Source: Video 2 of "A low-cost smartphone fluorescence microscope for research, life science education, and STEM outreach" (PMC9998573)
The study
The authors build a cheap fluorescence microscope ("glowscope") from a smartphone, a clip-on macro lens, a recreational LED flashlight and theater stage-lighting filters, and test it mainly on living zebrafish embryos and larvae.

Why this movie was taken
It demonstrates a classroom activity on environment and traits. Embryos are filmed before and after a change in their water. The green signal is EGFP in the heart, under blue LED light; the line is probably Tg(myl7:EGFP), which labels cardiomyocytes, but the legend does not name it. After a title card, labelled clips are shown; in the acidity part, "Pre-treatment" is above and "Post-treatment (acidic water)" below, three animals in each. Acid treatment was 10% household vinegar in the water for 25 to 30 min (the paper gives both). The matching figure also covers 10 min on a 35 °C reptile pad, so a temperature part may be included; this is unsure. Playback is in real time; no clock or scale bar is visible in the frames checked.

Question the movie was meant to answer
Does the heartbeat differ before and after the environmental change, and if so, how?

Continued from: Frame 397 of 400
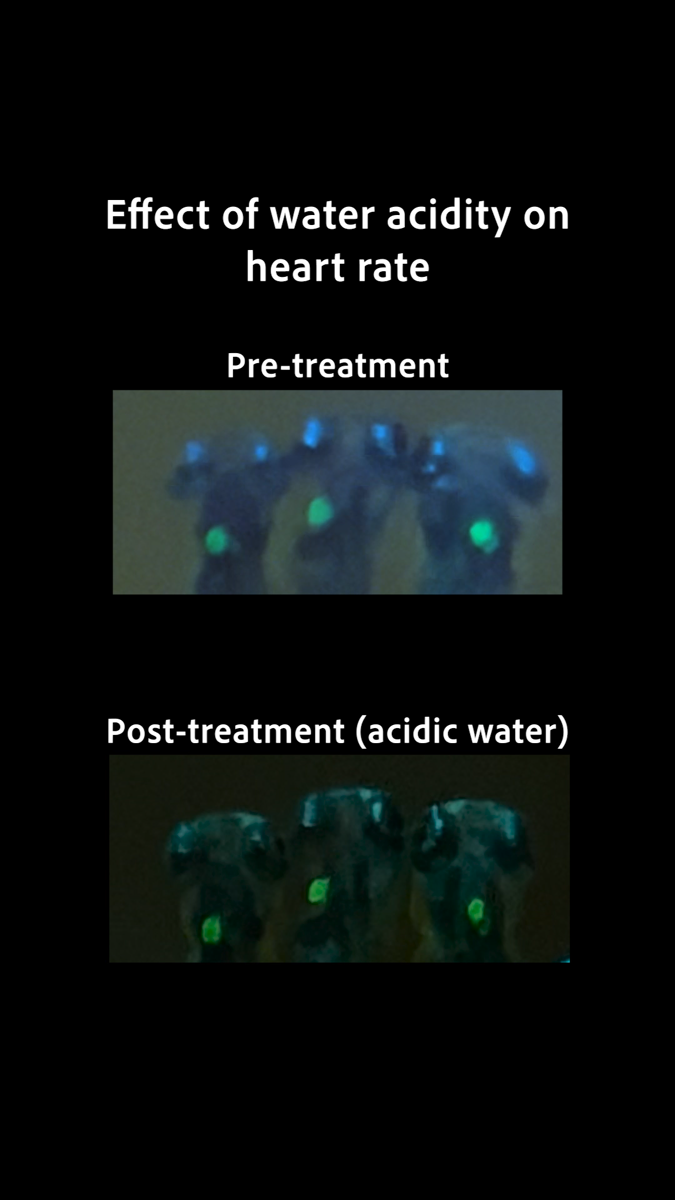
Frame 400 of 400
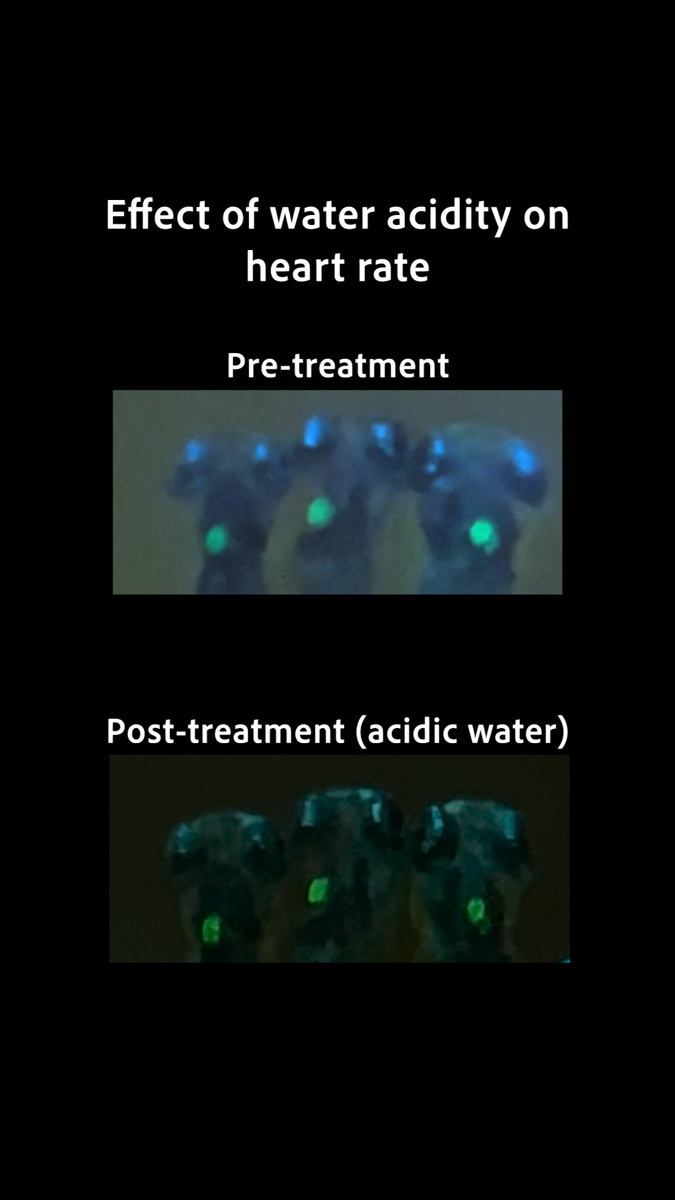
The hearts cover only a fraction of a beat in this last interval. The untreated middle heart starts to tilt from its broad, upright form, probably as its filled chamber begins to contract, and the untreated right heart keeps its fringe. After acid, the middle heart stays narrow and slanted while its notch softens slightly, and the left stays compact. The right heart's main patch opens into a squarer rim around a darker centre beside its rounded fringe, as it did about 21 frames earlier, probably the start of ventricular filling.

The movie as a whole shows slower beating after acid in all three embryos: about 24, 28 and 21 frames per beat in the left, middle and right animals, against about 14 in each before. Beats stay regular in both conditions. Contraction and chamber filling continue in acid, and the right heart's fringe slows together with its main patch, so the pacemaker probably slows without conduction to the muscle failing. Acidified myocytes are a plausible cause, and low pH alone slowed embryonic heartbeats in another zebrafish study (PMC6589083). A general stress response, cooling, or time and handling between the clips could contribute, and no embryos kept in plain water are shown to separate these.

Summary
The embryonic zebrafish heart pumps when pacemaker excitation spreads from atrium to ventricle, and each cardiomyocyte shortens and then relaxes so its chamber refills. EGFP in the heart shows this as changes in wall outline. After the title card (frames 1–95), three embryos appear at frame 96, before and after acid, and are followed continuously to frame 400. Before acid, the middle heart alternates between a broad, filled form and a narrow, tilted one, and the left heart between spread and compact forms. After acid, the left wall repeatedly opens around a darker centre and closes, and the middle heart alternates between broad and notched forms, so excitation and contraction persist. The slower treated rhythm is present from the start and is plain by frames 120–200. At frame 302 the untreated clip is blown up to fill the screen for one frame, an editing fault; its beats continue unbroken. The right heart's fringe and main patch change in turn in both conditions, most clearly after acid, where the fringe goes from a rounded sac to a thin strip (356–365, 379–388) and opens again (390–397), as an atrium emptying into a ventricle would.

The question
Answered for these three animals. The heartbeat slows after acid in all of them and does not stop or become irregular. The time per beat rises from 13.6 to 23.7 frames in the left embryo, 13.6 to 28.2 in the middle and 14.1 to 21.3 in the right, so their rates fall by about 43, 52 and 34 percent. These are means over 11 to 23 beats, with intervals varying by about one frame. The frame rate is not shown; if it is 30 per second, the hearts go from about 127–133 to about 64–84 beats per minute. In the right heart the presumed atrium keeps the same slow period as the main patch, so the slowing probably begins at the pacemaker and is not a ventricle skipping atrial beats. In another zebrafish study, media of pH 3.3–3.5 lowered embryonic heart rate from about 160 to 140–144 beats per minute (PMC6589083), a smaller effect after longer exposure. Three animals, with no plain-water control shown, cannot separate acid from time, handling or cooling; zebrafish embryos at 22 °C beat about half as fast as at 28 °C (PMC2291041). The movie contains no temperature test.

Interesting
1. Acid stretches the rest of the beat and leaves the stroke nearly unchanged. The middle heart narrows over about 4 frames in both conditions, but its re-expansion lengthens from about 2 frames to 8 and it stays compact longer. This suggests slower pacing with shortening preserved, though prolonged contraction or stiffer filling is possible. Moderate confidence; high-speed imaging with a calcium reporter would separate these.

2. The treated left and middle hearts drift from filling together (near frames 102, 242 and 385) to opposite phases (309). Steady periods of about 24 and 28 frames predict just this, so the pacemakers are independent and differently slowed, with no sign of irregular rhythm. High confidence in the drift; why the middle animal slows most is unknown. Beat traces from many embryos, with washout, would test it.

3. A darker centre inside the labelled wall is distinct mainly after acid (200, 303, 365). Slower beating might allow fuller filling, but the acid clip is also sharper, which could explain it. Low confidence; fixed-exposure light-sheet imaging of chamber volumes, with labelled blood cells, would test it.

